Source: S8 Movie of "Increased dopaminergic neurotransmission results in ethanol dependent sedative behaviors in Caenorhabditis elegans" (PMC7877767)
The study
The authors place adult C. elegans on agar plates with 400 mM ethanol and no food, film their crawling, and test how dopamine receptors, dopamine level and downstream neurons affect movement. They score the number and amplitude of body bends separately for the anterior and posterior halves of the body.

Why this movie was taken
It is part of a test of added dopamine. A wild-type (N2) adult was put on an unseeded plate spread with ethanol and dopamine (final 40 mM) and filmed at 120 min of exposure. Companion conditions are wild type with dopamine only and wild type with ethanol only. Single greyscale panel, no fluorescent marker, no printed clock or scale bar. The methods state 1 min recordings at 10 frames/s; the file has 606 frames but only about 193 distinct ones, so the true frame interval is unsure. The first frame is blurred.

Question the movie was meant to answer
How does a wild-type worm move, in the front and rear halves of its body, after 120 min on ethanol with added dopamine?

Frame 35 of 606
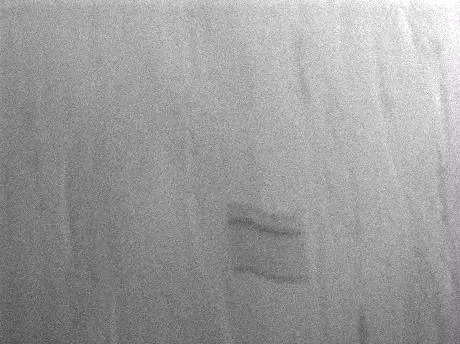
The system is one adult wild-type worm crawling by alternating contraction of dorsal and ventral body-wall muscle. In C. elegans, cholinergic motor neurons excite muscle on one side while GABAergic neurons relax the opposite side. During forward crawling, B-type motor neurons sense the bend in front of them and pass it tailward, so the wave pushes against the agar; A-type neurons drive reversal. Dopamine comes from eight mechanosensory neurons in the hermaphrodite (CEP, ADE and PDE) and tunes this circuit, partly through opposing DOP-1 and DOP-3 receptors on motor neurons. Ethanol depresses crawling, in part by opening the SLO-1 potassium channel, and high exogenous dopamine can itself slow or paralyse worms. The experiment asks how 120 min of both affects bending in the front and rear halves, which could respond differently if the drug effects are regional.

Here the worm holds a shallow, S-like curve, with much less bend than the deep sinusoid typical of an untreated crawler, so muscle drive is probably weak or nearly balanced between the two sides. The two similar outlines joined by a smear are most likely one animal doubled by plate motion, not two worms or a body bend. Head and tail cannot be told apart, and one posture cannot show whether a wave is travelling.

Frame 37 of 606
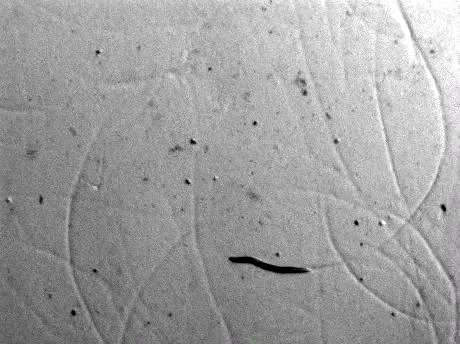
The worm keeps the same shallow S posture, so this short interval gives no evidence of a travelling bend. Its apparent shift belongs to the plate settling, and the sharp view confirms a single animal. The ends can now be told apart, correcting my earlier note: the tapered end is probably the tail and the blunt end the head. A faint groove trailing from the tapered end fits earlier forward crawling, headfirst away from it.

One gentle bend lies in the front half and an opposite one in the rear half, with the tail region nearly straight. Dorsal and ventral muscles must therefore differ a little in length along the body, but such a shape can be held by steady tone or passive stiffness as well as by active motor neuron drive. The short groove behind the tail is almost straight, which hints at low-amplitude bending on arrival. The longer tracks nearby may have been made earlier or by other worms, so they cannot be tied to this drug state.

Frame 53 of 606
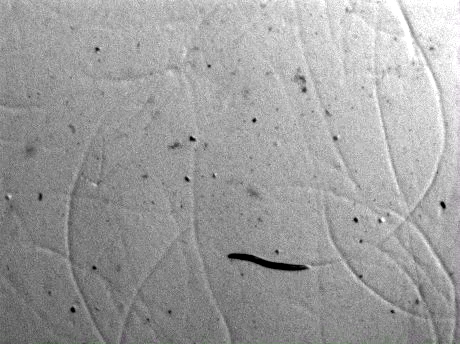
The worm loosens its posture slightly without crawling. The bend behind the head and its descent into the midbody become gentler, so the difference in length between dorsal and ventral muscle is shrinking there, while the shallow opposite curve in the rear half hardly changes. Both bends stay at about the same place along the body, so no wave is travelling tailward. Measured against nearby plate marks, the tail does not advance and the head gains about 1% of body length, which the straightening can explain.

The muscles are therefore not locked in a fixed contraction. Falling excitation on the contracted side, letting the elastic cuticle straighten the body, would explain this, as would a weak bend that starts but is not passed on by B-type motor neurons. The pause is short: each picture is held for about three frames, so if pictures were taken at 10 per second, these 16 frames last only about half a second. The companion wild-type worm on ethanol alone gains on average about 9% of its length in as many frames, so this worm is stalled at this moment, but so brief a stall does not establish lasting slowing.

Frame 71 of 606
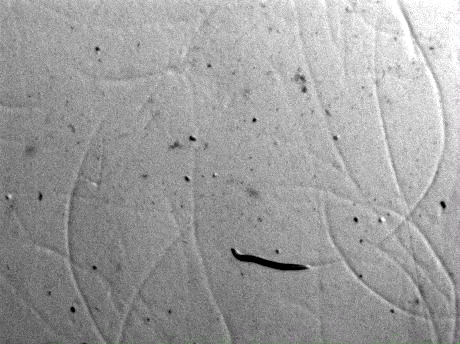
The worm now bends its head sharply while the rest of its body stays almost still. After barely changing at first, the tip swings to the side opposite the earlier anterior bend and hooks steadily tighter over the last eight or so frames, probably about a third of a second. Head muscle can therefore still contract strongly on one side, so the weak drive I inferred earlier does not hold for the whole animal. Such independent flexing of the blunt tip also strengthens its identification as the head.

In C. elegans, head and neck muscles have their own motor neurons, including RMD and SMD, so the head can swing without the ventral cord. The hook occupies roughly the front tenth of the body, and the tail moves forward by less than 1% of body length, so almost no thrust has resulted. This may be a foraging swing, or a new bend that B-type neurons have not yet relayed. A lasting failure to relay it would point to weak head-to-body coupling; a delay this short does not.

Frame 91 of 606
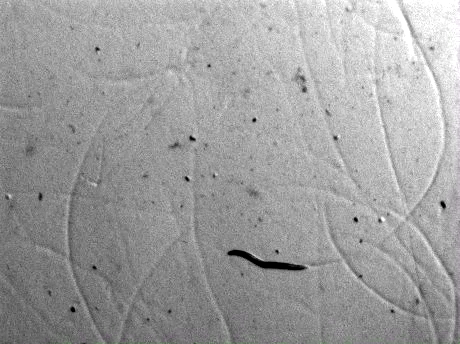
The worm now passes its head bend back along the body, so the hook was the start of a crawling wave and not just a foraging swing. The bend slides steadily from just behind the head to near midbody, and partway through, the head tip curls to the opposite side to begin the next half-cycle. Head muscle can therefore alternate sides, and neck and anterior-body muscles contract in sequence, as expected if B-type motor neurons relay the bend. This weakens the failed-relay idea for the front half.

The rear half stays almost straight, leaving a clear front-rear difference so far, though the wave may not have reached it yet. The whole animal gains only a few percent of its length. In efficient crawling, bends stay nearly fixed on the agar while the body slides through them; here the bend itself slips backward across the plate. Shallow bending and drag from the inactive rear probably explain the poor thrust, but a poorly gripping agar surface could too.

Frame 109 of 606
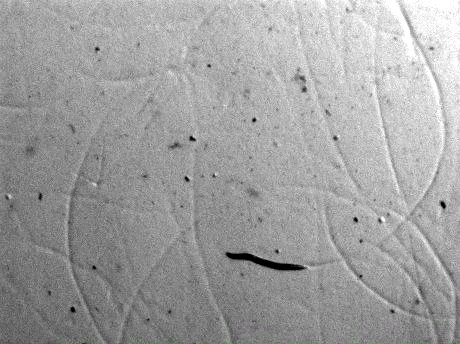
The worm now sends its first bend past midbody into the rear half, but the bend weakens as it goes. A fairly sharp curve just in front of midbody moves tailward and spreads into a shallow arc behind it. The rear half is therefore not cut off from the wave, and its earlier straightness was at least partly because the bend had not yet arrived. B-type motor neurons may be relaying the bend to poorly driven rear muscle, although passive elastic straightening could also spread and flatten it.

The opposite bend follows from behind the head to roughly the front third, also flattening. The head tip first curls further, then straightens and finally begins to lift the other way, so the head circuit keeps alternating sides. Yet the tail stays at the end of its groove, and the head's slight advance is explained mostly by the body straightening. Rhythm and tailward order thus persist, while bend depth and thrust remain poor.

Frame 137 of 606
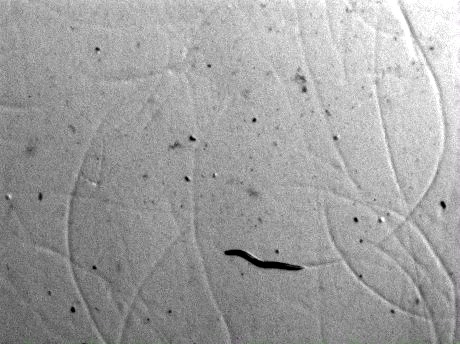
The worm starts a second full undulation cycle, with the head driving again and the rear following only weakly. The head hooks sharply to the same side as in the first swing. This bend then travels from behind the head to just short of midbody, while the head tip levels and curves the other way. The repeat comes about 45 frames after the first, or roughly 1.5 s if pictures held for three frames were taken 0.1 s apart. The companion wild-type worm on ethanol alone repeats its head bend about every 64 frames. The head's alternating circuit is therefore rhythmic and, in this cycle at least, not slowed; what is reduced is how far each bend carries the animal.

The preceding opposite bend fades as it moves into the rear half, which is nearly straight by the end. This repeats the earlier decline, strengthening the case for a real front-rear difference in bending; weak relay and weak muscle response remain equally possible.

The tail now draws forward by roughly 3% of body length, leaving more groove behind it. That is real but slight thrust, because the bend slips backward across the agar much farther than the body advances.

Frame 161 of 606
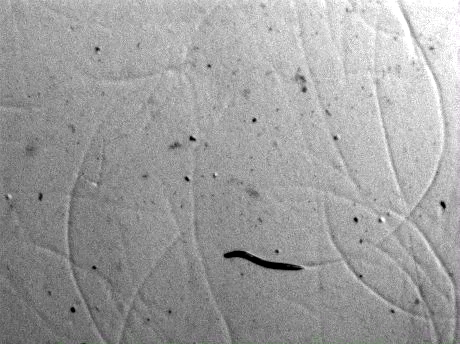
The worm's head holds to one side here: it has already switched to the opposite bend, lets that bend partly relax, then curls to the same side again instead of starting the next hook. Meanwhile the second main bend slides from near midbody into the rear half and spreads into a shallow arc, the same decline as in the first cycle, so the weak rear response repeats.

The first opposite bend is sharp just behind the head at the start, fades to a gentle slope over about ten frames, and is rebuilt about 20-25 frames after it first peaked. In the first cycle a single opposite bend was followed directly by the next hook. The switch away from the hook side was therefore prompt; what is delayed is the switch back. The cycle length I estimated from one repeat is therefore not steady. Head motor neurons may be exciting the same side twice before the other side takes over, or a foraging movement may be inserted into the crawling rhythm.

The tail gains less than half a percent of body length, and the small change at the head fits its change of shape, so this weak bending produces almost no thrust.

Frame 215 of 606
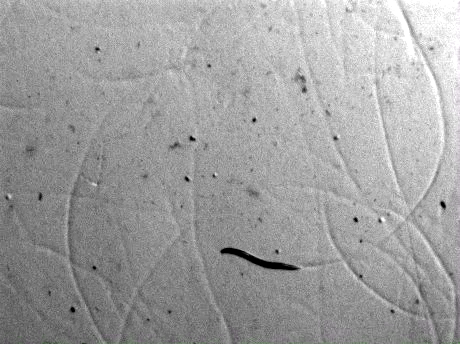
The worm completes a third head swing to the same side and again sends its bend tailward, so the repeated curl was a delay within an ongoing rhythm and not a stop. The head hooks more tightly than in the first two swings, then lifts steeply while the rear half is almost straight. The bend then passes from the neck to about midbody, becoming shallower. The tip meanwhile curls to the opposite side, relaxes, and is starting to curl that way again, repeating the double opposite bend of the last cycle. This third swing comes about 65 frames after the second, compared with about 45 before. The extra time lies mostly in the second opposite curl, so the cycle varies with how long the head stays on that side. Head muscle contraction remains strong once triggered, suggesting that timing is less reliable than local force there.

The tail is drawn forward by about 4% of body length, mostly during the strong head swing, and the head gains too. The anterior end is therefore probably pulling a passive rear. The bend still slips backward much farther than the body advances, and its rear amplitude remains low; weak relay and weak muscle response are still not separable.

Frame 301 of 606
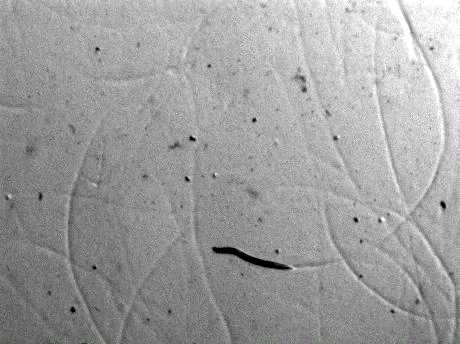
The worm completes another full undulation and its stride grows: between matching phases it advances 8-9% of its body length, against roughly 3-6% per cycle before. Head and tail gain by similar amounts, so straightening alone cannot explain it. Most of the tail's gain comes as the head hooks steeply and its bend travels from the neck to just behind midbody, and the tail then almost stops while the body flattens.

The bend is deeper than before as it crosses the midbody, roughly twice as sharp there as in the previous cycle, and a shallow opposite curve lies behind it. The rear is therefore probably not wholly passive, as I suggested earlier, although the bend fades again nearer the tail. The better stride thus goes with a bend that stays stronger farther back, which fits thrust being limited by bend depth along the body. The freshly exposed groove is nearly straight, which also fits low rear bending.

This swing follows the third by a little over 60 frames, much the same spacing as before and as in the companion worm on ethanol alone, so head rhythm is not what changed. The bend slips backward several times farther than the worm advances. More motor drive or better agar grip could explain the improvement.

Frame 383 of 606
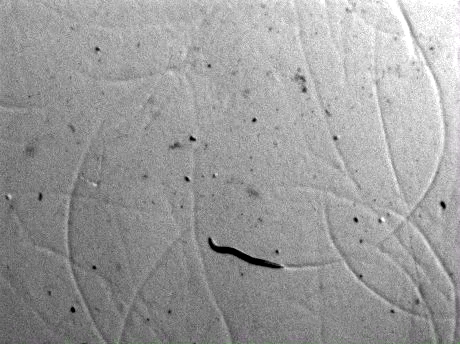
The worm repeats its better stride, advancing about 9% of its length between matching phases of one undulation, so the earlier gain was not a single lucky push. Head and tail move forward together while the hook travels from the neck all the way to midbody, with the gain spread evenly over that passage. The tail then nearly stops until the next hook. Propulsion therefore comes while the bend occupies the front half, including the part just ahead of midbody, and not from the head swing alone.

Rear muscle also takes part. The bend is still clear just behind midbody, with a shallow opposite curve nearer the tail, but it flattens by about two-thirds of the way back. Beyond midbody it slips tailward with almost no advance. The relay therefore carries the wave into the rear, where drive, muscle response or passive straightening may limit its depth.

The next hook forms on the same side about 70 frames later, close to the companion ethanol-only worm's 64. That worm gains about a third of its length per cycle, so bend depth and thrust are what differ, and not the rate of bending. Comparing single worms can suggest, but not establish, that the added dopamine is responsible.

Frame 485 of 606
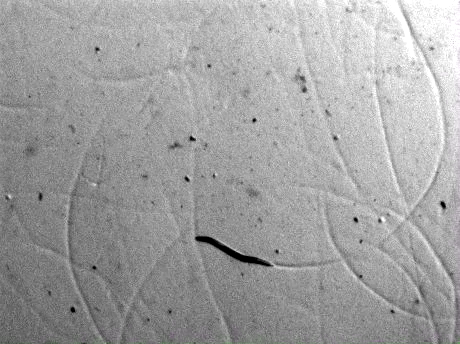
The worm keeps crawling in the same impaired but stable way, so its motor circuit is neither recovering nor failing over this stretch of about one and a half cycles. Matching hooked-head and flattened phases recur 60-65 frames apart, and each cycle moves head and tail forward 7-8% of body length, slightly less than before.

Thrust comes in pulses. The tail nearly stops while one bend fades behind midbody and the head turns to the opposite side and back; it then draws forward as the next steep hook travels from the neck toward midbody. The front half therefore still does most of the work, although only the head and neck bend steeply and the bend is already less than half as sharp by the front third. Rear muscle again forms a bend just behind midbody that flattens about two-thirds of the way back, so the regional difference is consistent, with its cause still unresolved.

The head reaches an older groove without obvious change in its rhythm or direction. The worm gains about 0.12% of its length per frame, less than a quarter of the companion ethanol-only worm's rate, although the two bend at nearly the same rhythm.

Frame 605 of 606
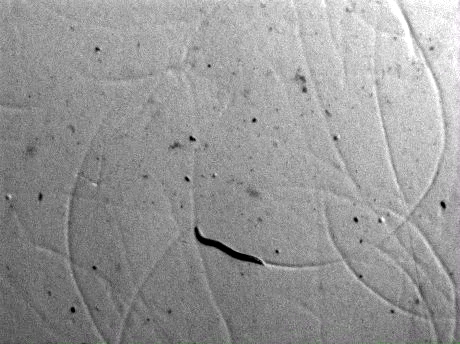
The worm ends the movie still crawling, but with its longest cycles so far: about 76 and then 84 frames separate successive head hooks, against mostly 60-70 before. The delay falls between swings. The steep hook passes from the neck to just behind midbody while head and tail advance; the worm then holds a shallow head bend to the opposite side for about 35 frames, its rear flattening and its tail still, before the head hooks to the usual side again. The switch back to the hook side is probably the slow step, though a spontaneous pause is possible; two long cycles do not establish decline.

Each cycle still gains about 7-8% of body length, so its stride is preserved while its rate falls a little. The tail moves again as the new hook forms, supporting front-led thrust. The head now lies along the older groove, but similar hooks formed away from it, so guidance by the groove is unproven.

Across the movie, the head hooks steeply at a near-normal rhythm, the body behind the neck bends shallowly, and the rear receives the wave but flattens it further. The companion wild-type worms, on ethanol alone or dopamine alone, bend deeply along the whole body and gain about a third of their length per cycle, so this worm's deficit appears with the combination; one worm per condition cannot prove it.

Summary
An adult worm crawls when head motor neurons alternate contraction between sides and B-type motor neurons pass each bend tailward. Ethanol and high exogenous dopamine can both depress this circuit. Frames 37-53 show a shallow, loosening posture without crawling. At frame 71 the head hooks sharply, and by frames 91-109 the bend travels past midbody, flattening behind it. Later cycles repeat this to frame 605. Hooks recur after about 45 frames at first, then 60-70, and 76 and 84 at the end. Each cycle advances the worm about 3% of its length at first, rising to 6%, then 7-9% from the fourth hook (frame 245) on. From frame 71 to 605 it advances a little over half a body length. Thrust comes in pulses while the bend crosses the front half. The circuit thus keeps its rhythm and tailward order, but with shallow bends and poor propulsion.

Rate is not the main deficit. The companion wild-type worms, on ethanol alone and on dopamine alone, also cycle about every 65 frames. If pictures held for three frames were taken 0.1 s apart, that is about 2 s, matching the usual 0.47 Hz of forward-crawling wild-type worms (PMC7986531). On that scale this worm gains about 3% of its length per second, against about 16% for the ethanol-only worm.

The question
Only the head and neck bend steeply (frames 71, 137, 301, 605). Peak-to-peak curvature is about half that of the ethanol-only worm at the head, a quarter in the rest of the front half and a fifth in the rear half. Weak bending therefore starts just behind the neck and worsens toward the tail (frames 109, 137, 485). The kymograph agrees: the rear body passes a fixed point with little sideways excursion, until the tail leaves at about frame 380. The movie answers the descriptive question clearly for one worm: bends remain regular in both halves, but shallow, especially in the rear. Wild-type worms with either ethanol or dopamine alone bend deeply along the whole body and gain about a third of their length per cycle, so the deficit appears with the combination. The dop-2 mutant on ethanol is similarly shallow and still slower. One worm per condition cannot prove cause.

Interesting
1. The worm makes its sharpest hooks to one side, and its path curves that way, yet its head spends about 65% of the time bent to the other side and 25% to the hook side (frames 37 to 605). The companion worms divide the time almost equally. Dorsal-ventral drive may be unequal. The bias is clear here, its cause unknown. Identify the vulval side in many worms and image calcium in SMD, RMD and dorsal and ventral muscle.

2. From frame 137 on, the head usually bends to the opposite side, relaxes, and bends there again before the next hook; the first cycle, without this repeat, is the shortest. Switching back may be the slow step, separate from muscle force; I am moderately sure. Longer true-rate recordings with head motor neuron imaging, with and without each drug, could test this.

3. The wave slips backward much farther than the worm advances, and the tail leaves a smooth, almost unwaved groove. Stride improves when the bend stays sharper at midbody (frame 267 on). Weak body drive, weak body muscle or poor agar grip could cause the slip. Vary agar stiffness, and optogenetically stimulate B-type neurons or body muscle: rescue by muscle stimulation alone would point to weak neural drive.

